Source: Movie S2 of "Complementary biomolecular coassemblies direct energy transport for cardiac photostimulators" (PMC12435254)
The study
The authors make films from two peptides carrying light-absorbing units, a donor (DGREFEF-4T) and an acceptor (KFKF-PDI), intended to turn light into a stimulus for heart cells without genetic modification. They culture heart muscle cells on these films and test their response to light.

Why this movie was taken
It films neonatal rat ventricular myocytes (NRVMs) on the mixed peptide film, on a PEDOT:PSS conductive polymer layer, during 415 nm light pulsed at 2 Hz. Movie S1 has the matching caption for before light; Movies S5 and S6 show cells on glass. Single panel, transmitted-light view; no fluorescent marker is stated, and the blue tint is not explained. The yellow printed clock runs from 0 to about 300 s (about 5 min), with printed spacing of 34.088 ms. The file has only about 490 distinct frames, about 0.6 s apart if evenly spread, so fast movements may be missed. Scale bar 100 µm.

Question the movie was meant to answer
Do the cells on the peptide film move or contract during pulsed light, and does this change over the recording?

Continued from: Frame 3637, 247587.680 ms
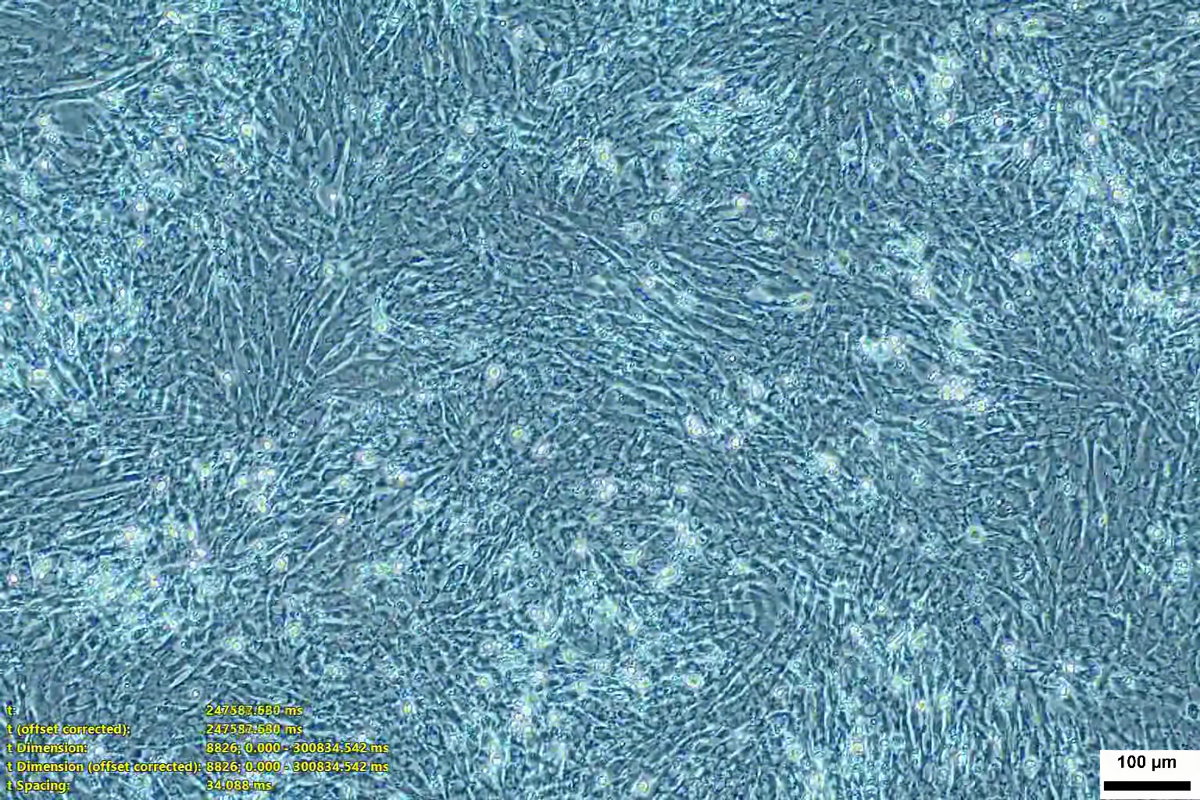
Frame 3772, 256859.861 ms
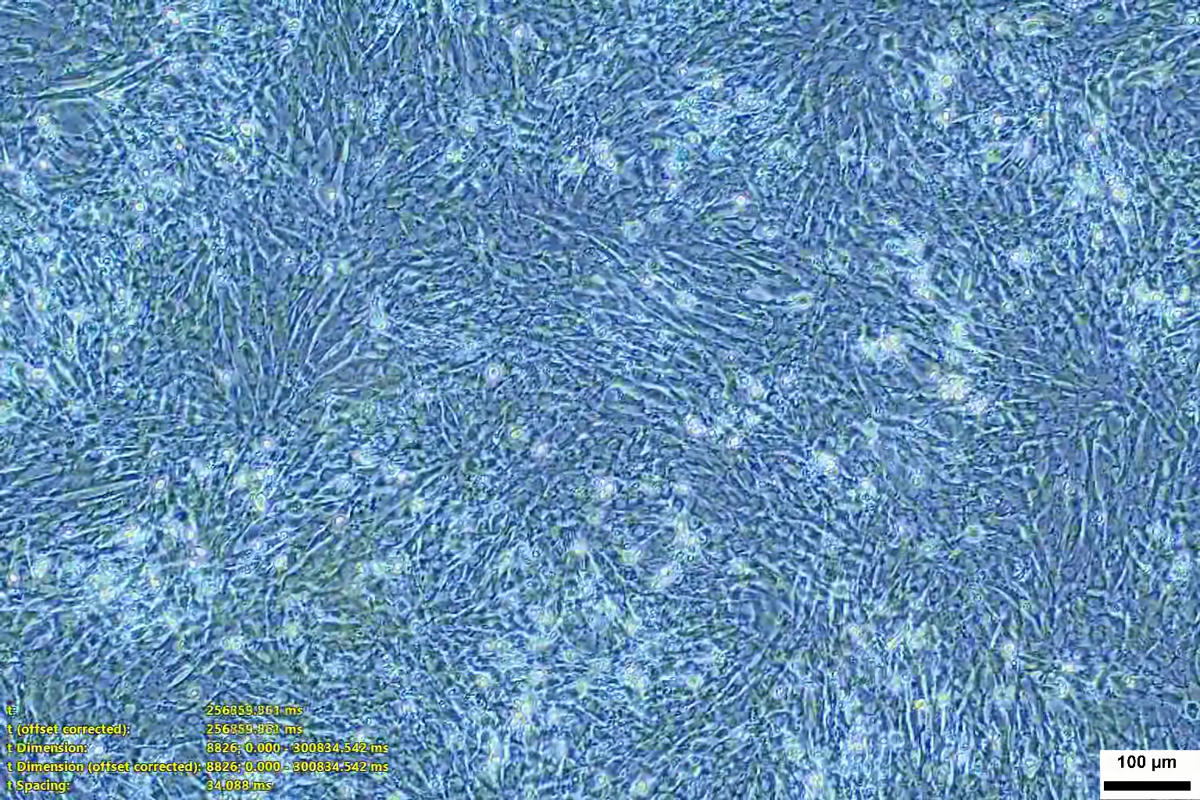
The myocyte sheet changes rhythm. After the beat at 247.6 s it is near rest until about 251 s, then appears displaced in four views in a row, 251.4 to 253.1 s, and is back near rest from about 254 to 256.9 s. The displacement is as large as in the preceding beats, about 1.4 µm in the most mobile patches.

Two explanations fit. The sheet may really have held a contraction for about two seconds and then paused, which would be unusual for ventricular myocytes, whose twitches generally last a few hundred milliseconds. More likely, the beat rate moved close to the rate of the views, near 1.8 per second, so that successive views caught almost the same stage of successive beats and turned a fast rhythm into a slow wave. A shift from about 1.35 to 1.7 beats per second, or from about 2.3 to 2.0, would do this.

Light covers the field near 248.7 and 254.7 s and again, off the 6 s cycle, at 256.9 s. The cells are near rest in all three, so no single pulse marks the change of rhythm.

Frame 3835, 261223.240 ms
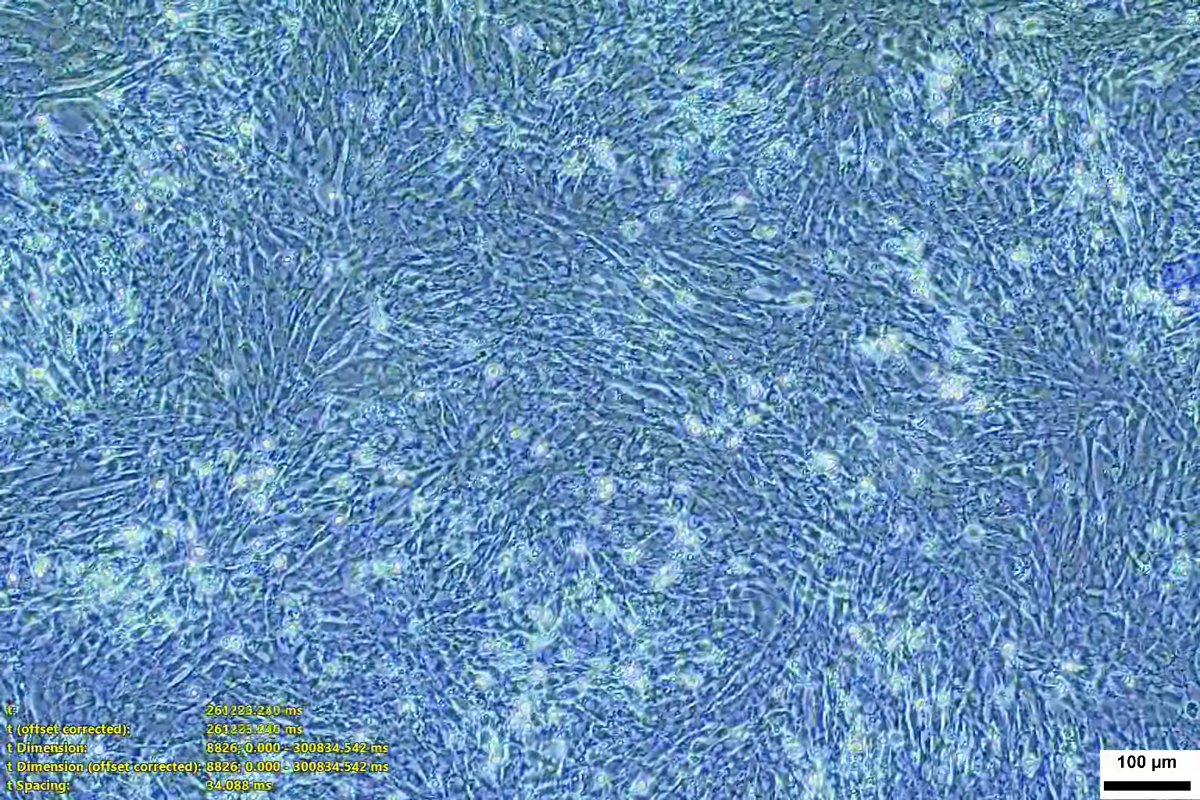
The myocyte sheet looks nearly at rest through most of this interval, then starts to be displaced slightly, by up to about 0.3 µm, after 260 s. Either it pauses between beats, or its rhythm now so nearly matches the spacing of the views that each one catches it relaxed. The second is probable after the slow wave just seen, because the views then step only a little way through the beat each time.

Light is off the cells by about 258.5 s, fills the field near 260.7 s and is strongest over the lower sheet at 261.2 s, so the 2 Hz train continues. The cells do not jump when the light returns. If the sheet were following every pulse, its position should change on the same 6 s cycle as the light, and this quiet stretch together with the wave before it is already longer than that. Control of the beat by individual pulses therefore remains unlikely.

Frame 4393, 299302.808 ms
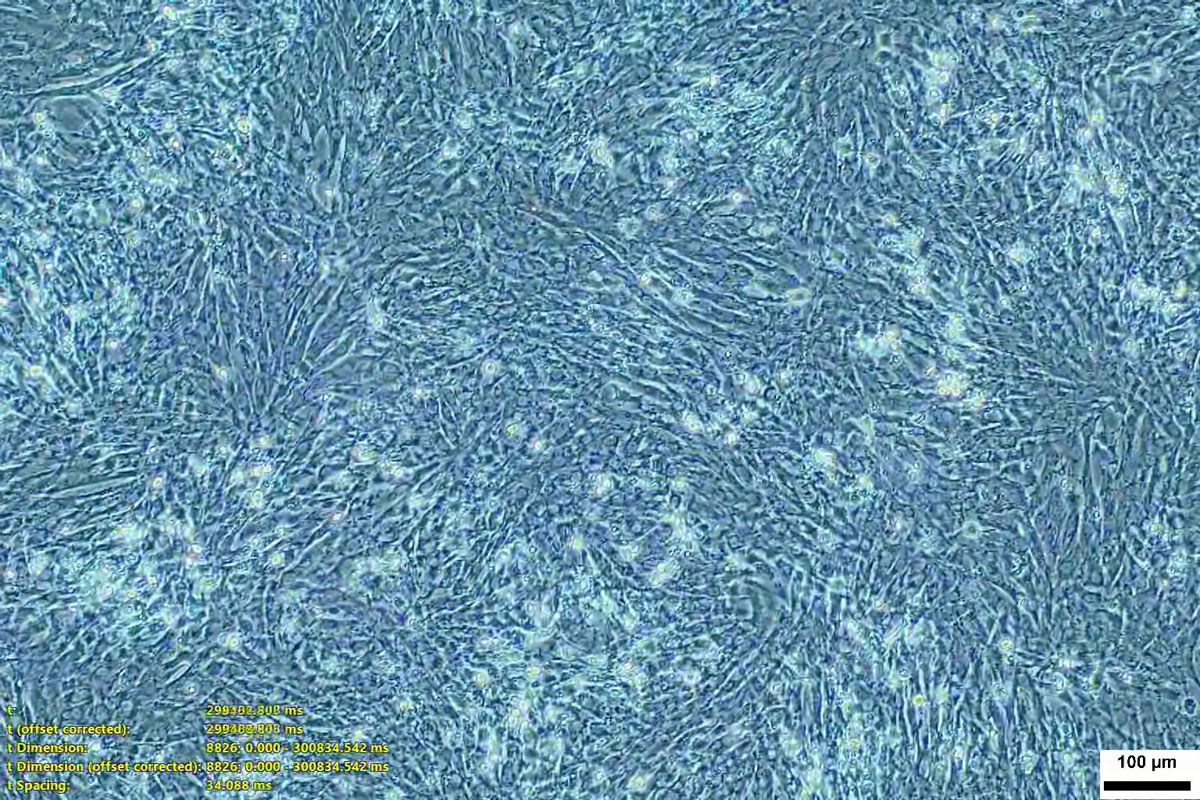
The myocyte sheet shows slow waves of displacement, reaching a full peak near 265, 273 and 281.5 s and easing toward rest near 268 and 276 s. From about 282 s most views find it close to the shortened position, with only partial relaxations near 287.5, 291, 293.5 and 296.7 s. The first peaks are as large as the earlier beats.

The waves are probably a fast beat seen in slow motion, at a rate within about 0.1 beat per second of the 1.8 views per second. Their spacing of about 8 s differs from the 6 s return of the light, near 266.7, 272.7, 278.7, 284.7, 290.7 and 296.7 s, so even this changed rhythm is not one beat per pulse. Two of the late relaxations fall in lit views and two do not, too few to show locking.

The late stretch has another possible reading: relaxation may be becoming incomplete, as rapid beating or raised resting calcium can cause in cardiomyocytes generally. No rounding or detachment appears. The sheet also drifts by roughly 5 µm as a whole, which is separate from the beat.

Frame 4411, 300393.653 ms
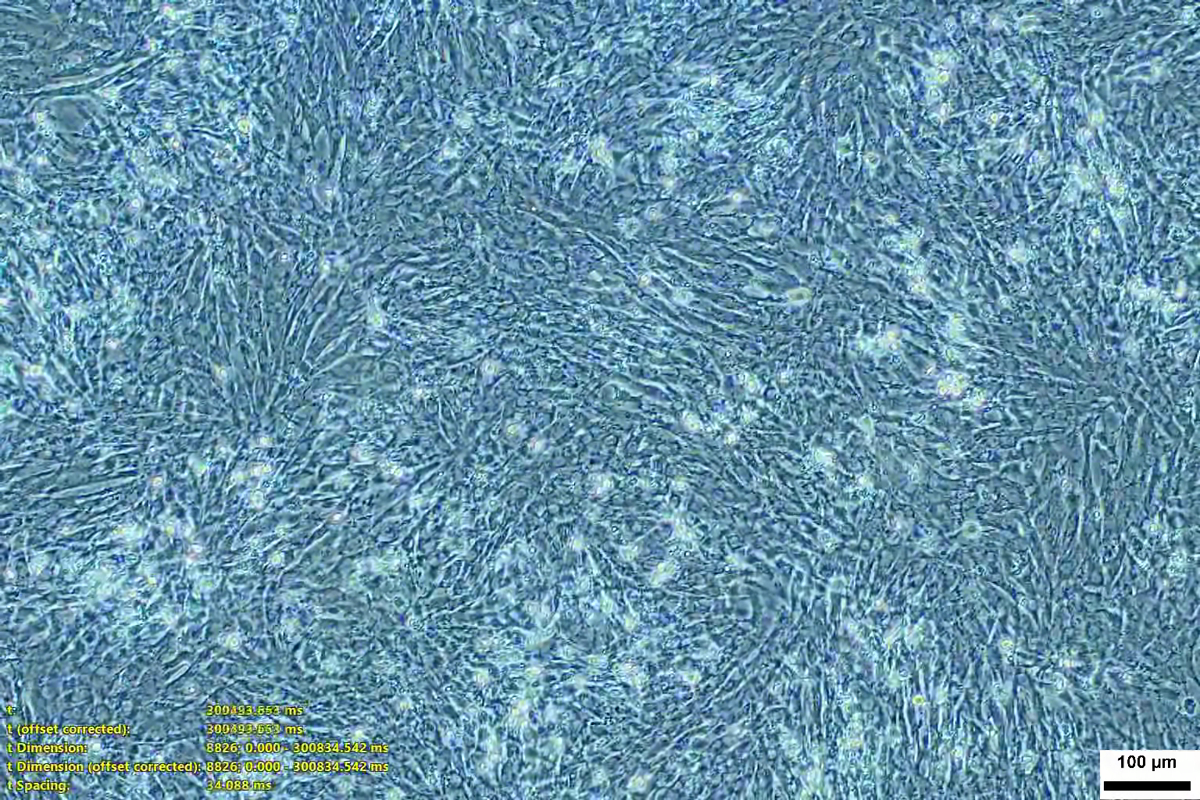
The myocyte sheet stays close to its displaced, shortened position through these last views and moves by no more than about 0.2 µm. With only three views in a second, this may be a fast beat caught at nearly the same stage each time, or a sheet that relaxes incompletely between beats. The cells curving around the rounded bodies below the centre remain spread and attached, so there is no gross retraction.

No clear pulse light falls in this second. A faint tinge reaches the upper sheet at 300.4 s, while the last full-field lit view was near 296.7 s, so the next would be expected only after the recording ends.

Across five minutes the sheet went from stillness, through weak twitches beginning near 95 s, to strong coordinated beating and then a changed rhythm after about 250 s. None of these phases repeats with the 6 s appearance expected for one beat per pulse. The light may have shifted excitability slowly, but a spontaneous start of beating would look the same.

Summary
In cultured cardiomyocytes generally, depolarization opens L-type calcium channels, calcium release from the sarcoplasmic reticulum shortens the sarcomeres, and gap junctions spread the beat. The donor-acceptor film is meant to start this chain when it absorbs light. Here a crowded, locally aligned sheet, possibly including fibroblasts, was still from 0 s and stayed still after pulse light first appeared near 7.6 s. Near 95.4 s, many patches began to shift and recover together. The movement grew from about 0.3 µm to about 1.4 µm in the most mobile patches by roughly 160 to 175 s, held steady to about 248 s, then changed rhythm into slow apparent waves. From about 282 s most views found the sheet near its shortened position. No rounding or detachment followed perhaps 600 pulses.

The whole sheet also slid about 35 µm, mostly one way. This drift began before the beating and was shared by all patches, so dish or stage movement explains it best.

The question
The cells do contract during pulsed light, and contraction changes over the recording: none for 95 s, then onset, growth, a plateau and a change of rhythm. The beats are not paced one-to-one. At 0.545 s per view a 2 Hz rhythm should repeat every 6 s, as the light does, but the beats repeat every 1.6 to 2.7 s until about 248 s and then in waves about 8 s apart. Lit views catch the sheet both displaced and relaxed. True rates near 0.5, 1.3 or 2.35 beats per second all fit the main phase.

Whether light started the beating is unresolved. The same field in Movie S1 shows no beat before light, but that movie lasts only 26 s. A different film culture in Movie S3 beats in bouts without light, and cells on glass beat now and then both before and during light (Movies S5 and S6). A slow effect of the light and a spontaneous restart both fit.

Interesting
1. Beating starts nearly 90 s after the first visible light, not with the first pulses. Slow warming, accumulating photoproducts or a small lasting depolarization could raise excitability; polymer films elsewhere change membrane voltage through both charge and heat [PMC4354102]. A spontaneous bout is equally possible. I am sure of the onset and unsure of its cause. Repeated light-on and sham trials with voltage imaging and a temperature probe would test it.

2. After about 248 s the rhythm changes. I think the rate moved close to the 1.8 views per second, which turns fast beats into slow waves, but a real pause with long contractions, or incomplete relaxation near the end, is possible. Filming at 50 frames per second or more, with calcium imaging, would decide.

3. Patches move along different axes and some hardly move, although the beat is shared. Local alignment and balanced pulling between neighbours probably set this pattern. Traction force microscopy, compared with sarcomere and connexin-43 staining, would test it.

